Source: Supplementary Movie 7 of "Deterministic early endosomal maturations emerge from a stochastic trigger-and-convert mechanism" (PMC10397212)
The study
The authors image endosomes in live cultured human cells and ask how very early endosomes (APPL1-positive) become early endosomes (EEA1-positive). EEA1 is a long tether protein that can bind endosomes by either its N- or C-terminal end.

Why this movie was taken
It follows one endosome by live fluorescence lifetime imaging (confocal) in RPE1 cells expressing EGFP-EEA1 (EGFP on the N-terminus) and mRFP-Rab5; no drug treatment is mentioned. FRET to Rab5 shortens EGFP lifetime when the N-terminus is at the membrane. Photons are split into a short component (1.006 ns; NT EEA1, blue) and a long one (2.600 ns; CT EEA1, green); overlap looks cyan. Left: image; the thin magenta line is probably the followed endosome's track (not stated). Right: its normalised NT and CT intensities and NT:CT ratio (magenta), drawn progressively; bold lines are probably 3-frame averages, as in the matching figure. Dashed lines mark events noted by the authors. The time axis runs from 0 to just over 1000 s. The scale bar is unlabelled (2.5 µm in the apparently matching figure).

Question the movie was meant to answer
How do the N- and C-terminally bound EEA1 signals on a single endosome behave over time, and does this relate to its encounters with other endosomes?

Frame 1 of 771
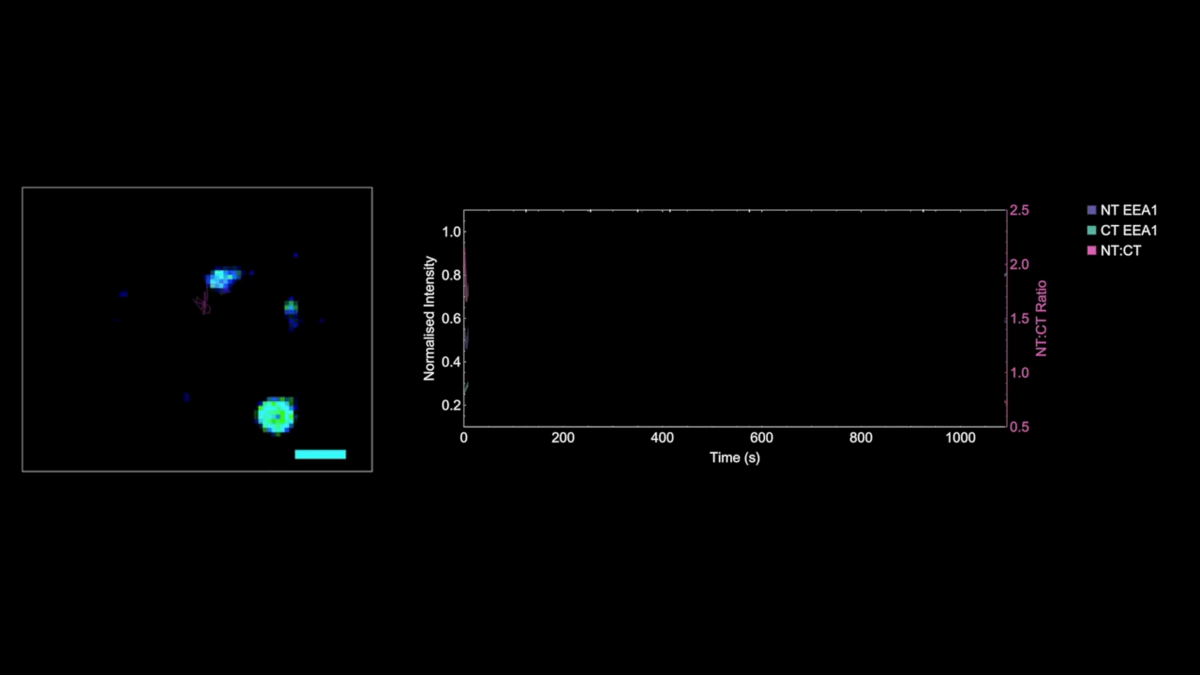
Endosomes in this RPE1 cell carry EEA1, a long coiled-coil dimer with a membrane-binding site at each end. From other work, its N-terminal zinc finger binds Rab5, while its C-terminal FYVE region binds PI3P with a further Rab5 site beside it [PMC12162657]. A very early, PI3P-poor endosome should therefore favour N-terminal attachment, and a PI3P-rich early endosome can hold the C-terminus, leaving the N-terminus free to reach for another Rab5 membrane. The EGFP lifetime reports which end is docked: mRFP-Rab5 quenches EGFP held at the membrane, giving the NT signal, whereas a distant N-terminus gives CT, though EGFP lacking a nearby mRFP-Rab5 would also read as CT. The experiment asks whether one endosome switches between these modes, and whether meeting other endosomes drives the change.

At the start, the endosomes are already at different stages. The largest carries strong NT and CT signals together, as expected of a more mature early endosome, while faint neighbouring puncta show almost only NT. A small endosome nearby has CT with an NT-rich end. The followed endosome, probably the NT-rich one beside the track, begins with NT near 0.5, CT near 0.25–0.3 and an unsmoothed ratio around 2. It leans far more to N-terminal attachment than the large endosome does. The signals are normalised, so the ratio shows direction of change rather than which end holds more molecules. No encounter can be judged yet.

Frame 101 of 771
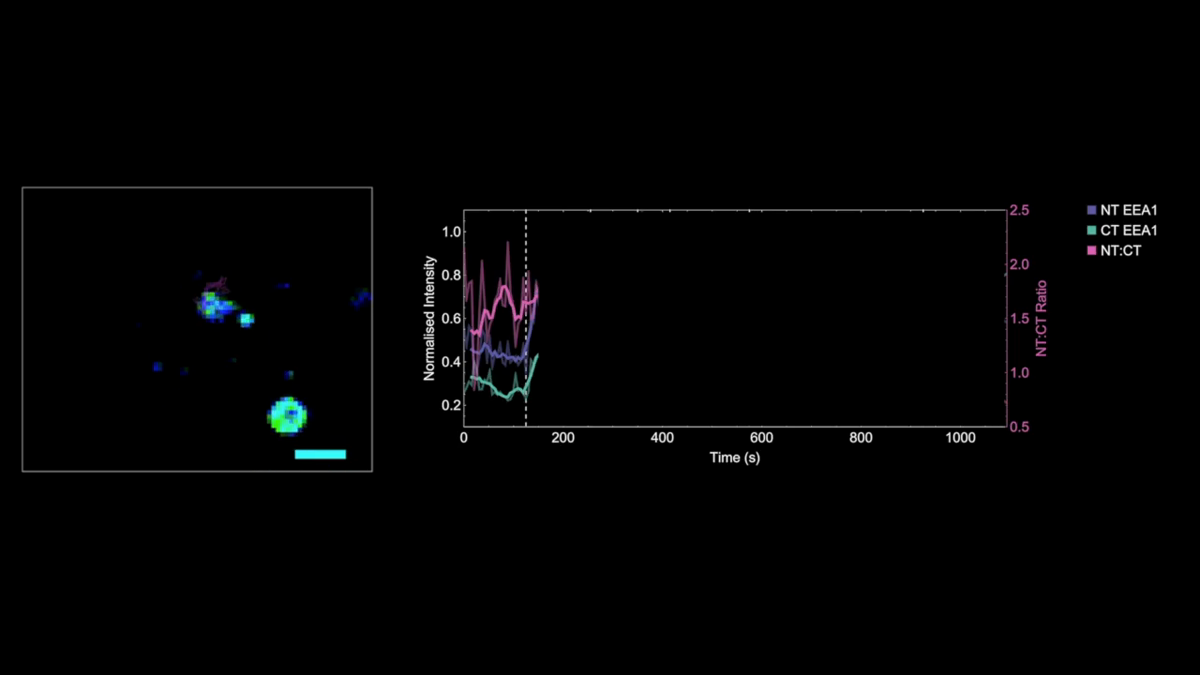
The followed endosome tethers a smaller one for about 50 s and then lets it go, while its plotted EEA1 signal starts to climb. For about the first 120 s NT and CT drift slightly down, with a smoothed ratio of roughly 1.4–1.8, so the initial ratio near 2 was probably noise. A small endosome carrying both signals, probably the one noted earlier, approaches and abuts the body by about 90 s. The pair is nearly continuous until about 125 s, the authors' first marked event. A narrow side lobe then pulls out, and by about 147 s a bright punctum sits free beside the body. It has about the same size and brightness as the partner before contact, so this is probably the same endosome leaving without full fusion.

Around the release NT climbs from about 0.42 to 0.7 and CT from 0.27 to 0.43 with the ratio near 1.7, as expected of added EEA1 rather than a switch of ends. Yet the body itself is no brighter than before contact. The rise may therefore include the partner or reflect how the trace samples a changing shape; a brief transfer or fresh recruitment remains possible.

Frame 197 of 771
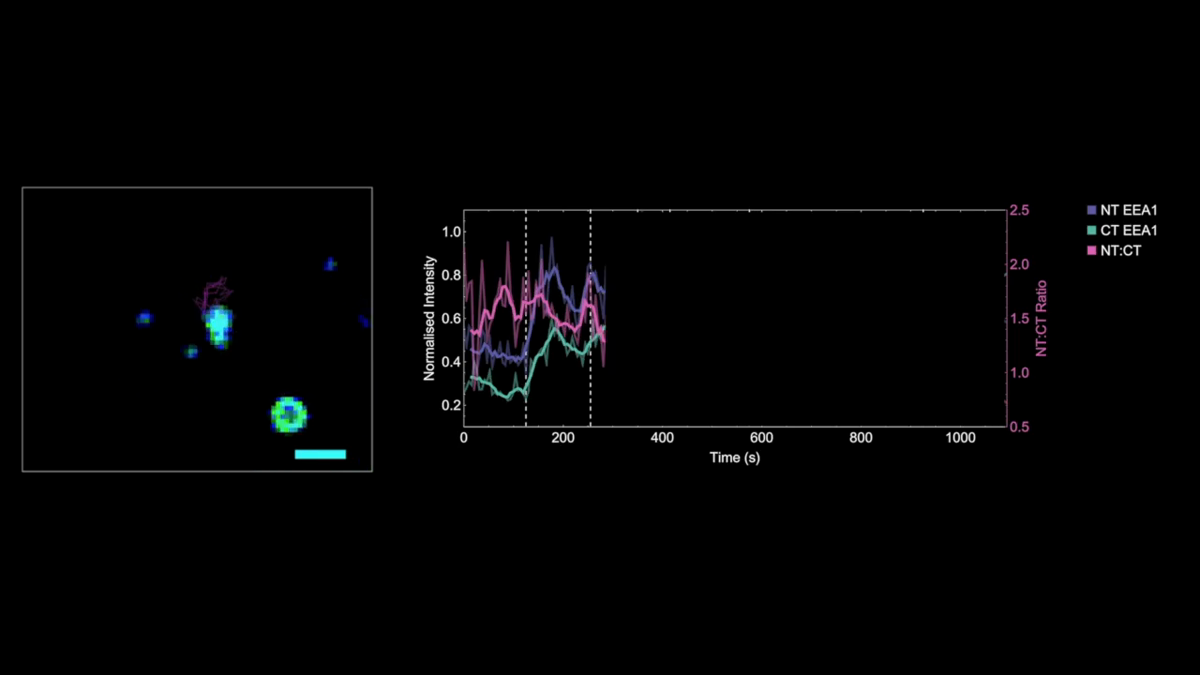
The followed endosome recaptures the partner it released, absorbs it slowly, and then takes in another small endosome. The bright punctum stays free and undimmed until about 195 s, which argues that it gave up little EEA1 at the first contact. The body beside it is compact but carries no clearly greater total signal than at the start, although the trace has doubled, so an EEA1 gain from that contact is not secure.

The punctum docks again by about 200 s, persists as a side lobe for some 40–50 s, and is drawn into an elongated body by about 255 s, the authors' second event. A second small, NT-rich endosome touches the body near 265 s and is no longer separate by about 275 s, leaving the body longer. Displayed CT on the body now rises well above its starting level, partly because the partners bring their own. This suggests tethering before fusion, though unresolved apposition remains possible.

NT and CT first decline together from their peak near 180 s, and the ratio falls to about 1.4, mainly because CT catches up while both are still rising. NT then surges to 0.8 around the second event and the ratio returns to 1.6. It drops to about 1.3 as CT keeps rising and NT slips. Mergers probably deliver N-terminally bound EEA1 and Rab5 membrane, with PI3P then favouring C-terminal binding.

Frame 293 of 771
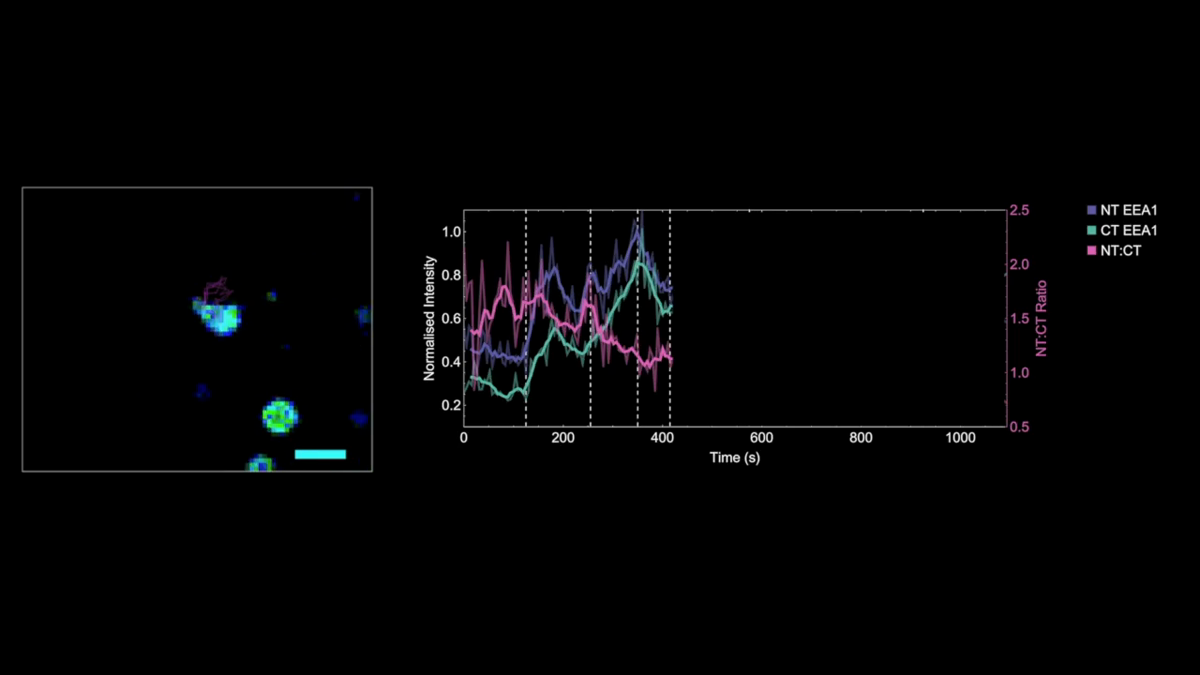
The followed endosome is shifting toward C-terminally held EEA1 while its plotted EEA1 still rises overall. Between about 285 and 350 s, smoothed NT rises from roughly 0.7 to 1.0, but CT rises proportionally more, from about 0.5–0.55 to 0.85, taking the ratio from 1.3 to near 1.15. This fits PI3P building up and recruiting EEA1 through its FYVE end, although partner-derived CT may contribute. A tail left by the recent mergers persists until about 315 s and then compacts.

Brief contacts, not a merger, surround the third marked event near 350 s. A small, mostly NT endosome abuts the body at about 325–335 s and moves off by 345–350 s; a faint NT punctum then touches the opposite side at about 358 s and is gone by 372 s. Either could be the encounter the authors marked. Both plotted signals fall by roughly a quarter by 400 s while the ratio stays near 1.1–1.2. The body's total displayed signal changes much less and the largest neighbour shows no matching drop, so EEA1 may be spreading away from the sampled spot rather than leaving, with no further end-switching.

The small endosome that had touched earlier, NT-rich with some CT, stays close, returns and abuts the body by about 410 s, at the fourth event near 415 s. Fusion is not yet shown.

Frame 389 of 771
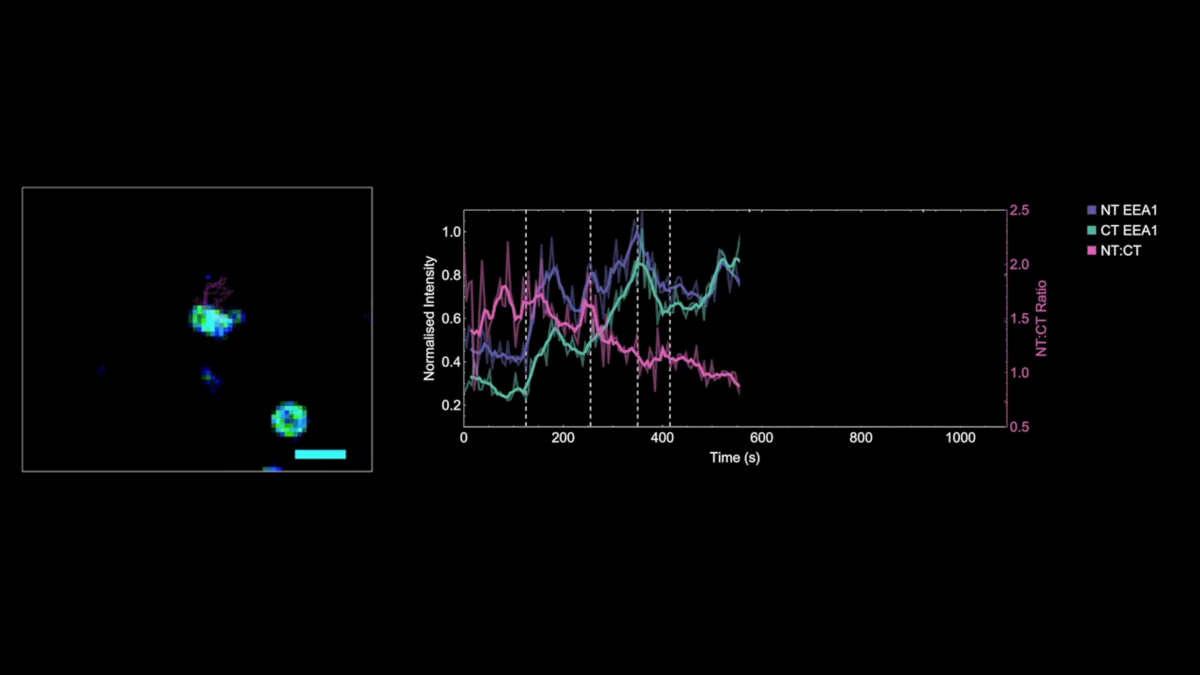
The followed endosome takes in its fourth partner slowly, and its normalised EEA1 balance tips from NT-weighted to CT-weighted. After the contact it occupies about a quarter more area and keeps that size, so the partner stays with it. The body is extended near 440 s, still lobed at about 495 s, and rounds up only by about 520–530 s, so absorption or tight apposition are both possible.

The signals barely move at contact: smoothed NT stays near 0.7–0.75 and CT near 0.65 until about 470 s. CT then climbs to about 0.85, while NT peaks near 0.85 around 515–520 s and slips back to 0.75, taking the ratio from 1.15 through 1 at about 490 s to just below 0.9. Because the partner was small and NT-rich, its own EEA1 poorly explains this delayed CT gain. PI3P made after fusion and recruiting EEA1 by its FYVE end fits better. Rounding up may have raised both plotted signals, and lost mRFP-Rab5 could lower the ratio.

By about 540–555 s a small NT-edged lobe projects from the body, either another endosome docking or a tubule.

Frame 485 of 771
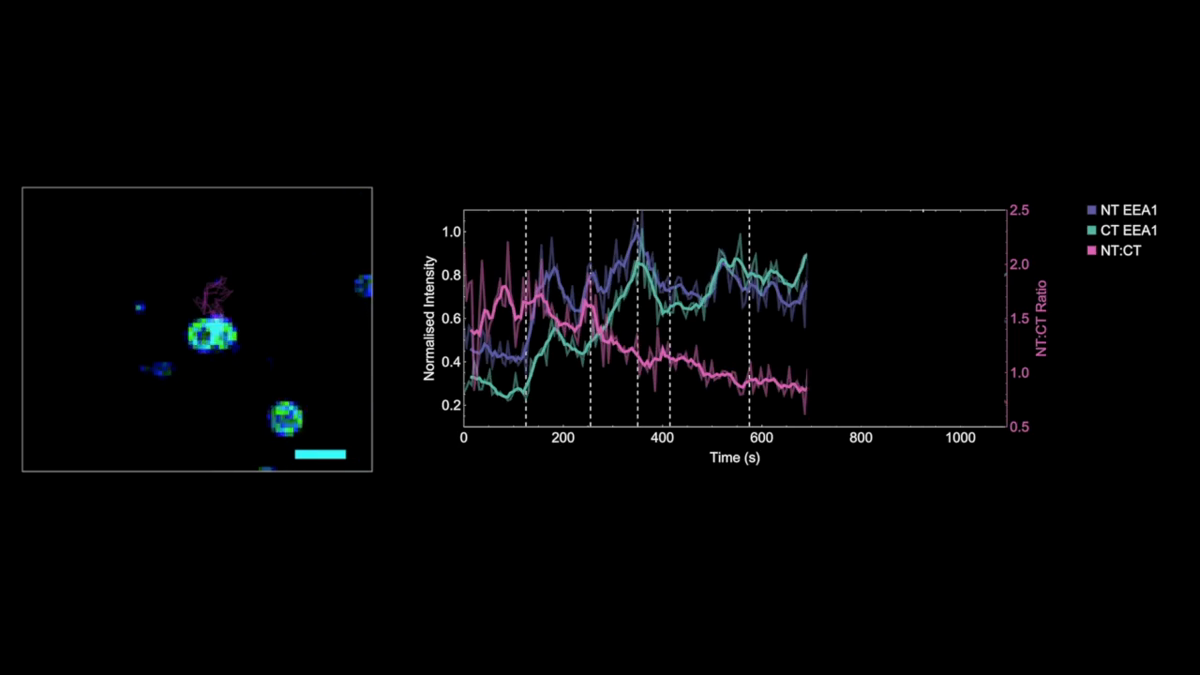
The followed endosome now holds its CT-weighted state through another encounter. The small NT-edged lobe draws into the main body around the fifth marked event, near 575 s, and is no longer distinct by about 600 s, so docking followed by fusion fits better than a tubule, though a retracting tubule is not excluded. This contact brings no clear NT burst, unlike the early ones: smoothed NT drifts from about 0.75 to 0.66 by 660 s with CT near 0.75–0.85, then both turn up together, and the ratio remains around 0.85–0.95. A small input probably matters little to a membrane already rich in PI3P and FYVE-bound EEA1.

The body now resolves into two joined compartments with dim centres and a strong NT-plus-CT zone between them. These could be endosomes tethered by EEA1 or caught mid-fusion, so complete absorption of the fourth partner is less secure than its rounding suggested; overlapping membranes could also brighten the junction. The small free endosome nearby stays mostly NT.

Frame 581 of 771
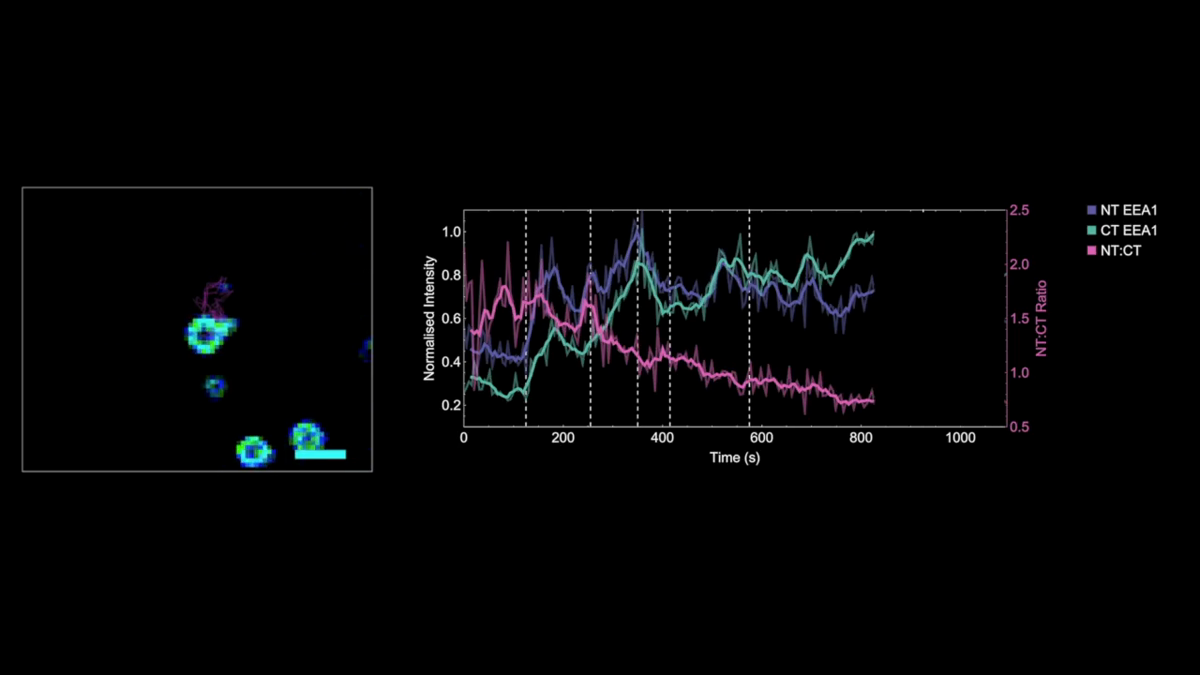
The followed endosome moves further toward C-terminal EEA1 attachment as its two joined compartments give way to one large ring. Both dim centres are still distinct near 710–720 s. By about 730 s EEA1 outlines a single main lumen with a strong NT-plus-CT patch on one side, which fits delayed fusion, although the partner could have slid above or below the focal plane. Within seconds a faint, NT-rich punctum that had hovered nearby comes up to the ring, touches it at about 740–747 s and is no longer seen by about 752 s. It may have been absorbed or left focus.

The change of balance falls in this window: NT drops from about 0.77 near 700 s to 0.61 near 760 s, while CT dips to 0.79 and is already recovering, taking the ratio from 0.88 to about 0.73. Both signals then climb together, CT to about 0.98 and NT to 0.73, with the ratio flat. The later climb is therefore added or redistributed EEA1 rather than more end-switching. PI3P-dependent recruitment through FYVE could supply it; the visitor was too faint to do so itself.

The side patch persists and tapers outward by 825 s, as a partner remnant or a tubule. The small free endosome drifts closer, still without contact.

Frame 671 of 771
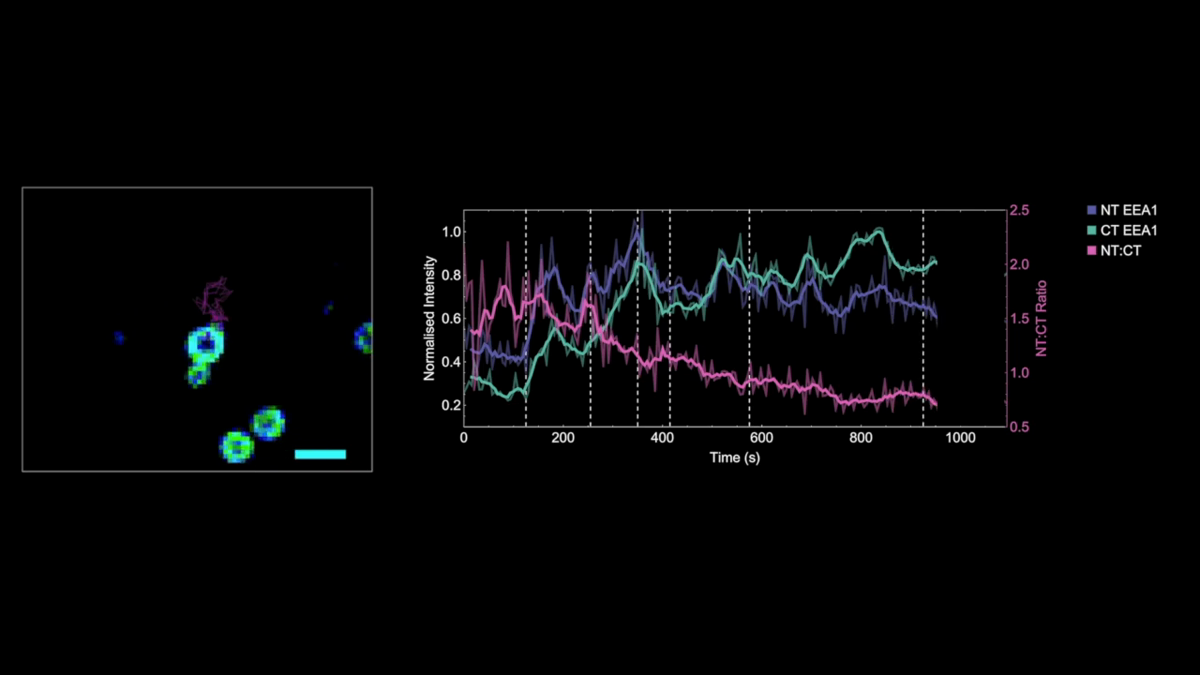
The followed endosome keeps its CT-weighted coat and captures the small endosome that had stayed nearby, after touching and releasing it first. The side patch loses its tip and merges into the rim by about 868 s, through completed fusion or tubule retraction. CT then drops from about 1.0 to 0.83 by 880 s and NT slips too, so the late CT climb was not sustained; membrane loss, EEA1 turnover or focus drift could explain this.

The small endosome comes up against the rim at about 874 s, is joined by a thin neck near 895 s, and separates again by about 900–910 s. It rejoins by about 920 s, just before the sixth marked event near 925 s; a neck carrying NT and CT links them, and by 953 s the partner is still a distinct lobe. This repeated capture fits EEA1 held by FYVE on the mature endosome reaching partner Rab5 with its N-terminus. Again no NT burst follows: NT falls to about 0.61, CT edges to 0.86, and the ratio slips from 0.8 to near 0.7.

The partner itself is changing. It was faint and mostly NT until about 865 s, but gains CT from the first touches onward, including while apart near 900–910 s. PI3P made on its own membrane or transfer during contact could explain this; full fusion is not shown.

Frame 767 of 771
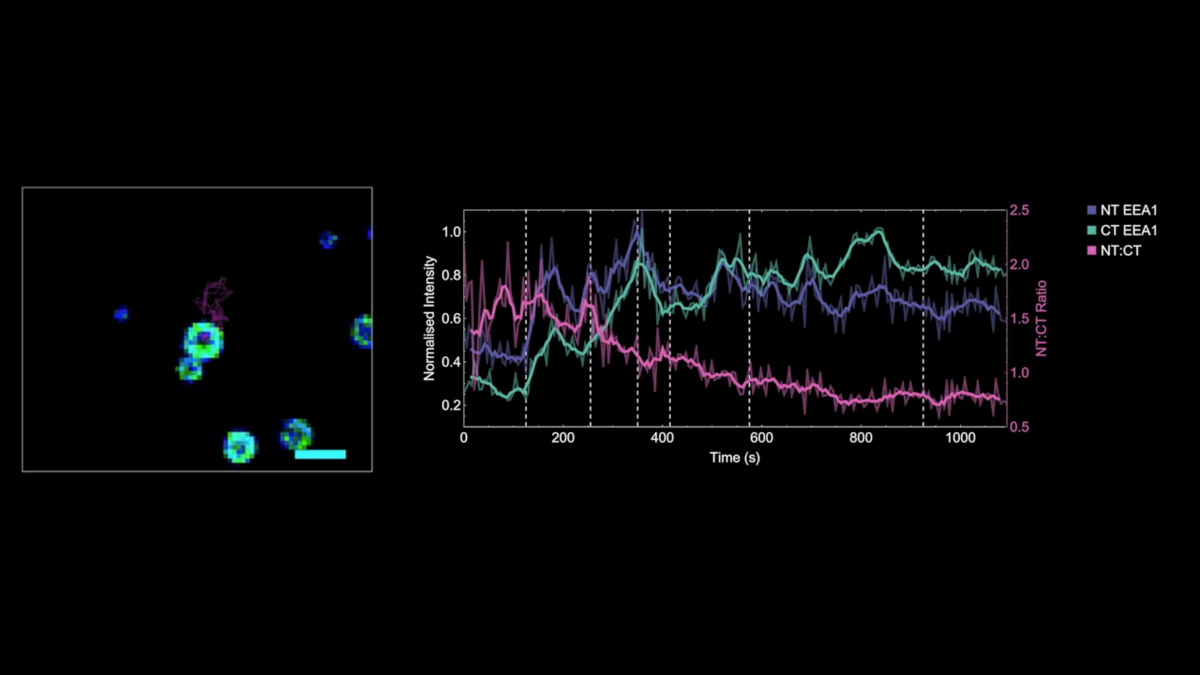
The followed endosome has settled into a CT-weighted state and keeps hold of its last partner without absorbing it. Its ratio rises slightly from about 0.7 near 955 s, then stays around 0.75–0.8 to the end, with CT near 0.8–0.87 and NT near 0.6–0.68, so the conversion has levelled off.

The small endosome is still a separate body about 165 s after the sixth event. It swings around the larger rim, comes briefly free with a dark gap near 1,043 and 1,068 s, and each time is back in contact within about 10 s. Repeated release and recapture fit a flexible tether, probably EEA1 reaching from PI3P-rich membrane to partner Rab5, better than stalled fusion; simple apposition also fits. Its make-up fluctuates from image to image, yet it is clearly altered: its CT signal is about three times what it carried before docking and its displayed NT-to-CT balance is now close to that of the large endosome, even when detached. The partner therefore appears to be converting too, though the rim's blurred light could add a little.

Overall, the ratio falls from roughly 1.5 to 0.8, mostly during the encounters before 600 s. The largest neighbour dims in both signals over the first 700 s without a matching shift in balance, so imaging drift or bleaching alone does not explain the change. That fits fusion-assisted maturation, but one endosome cannot separate the effect of encounters from that of elapsed time.

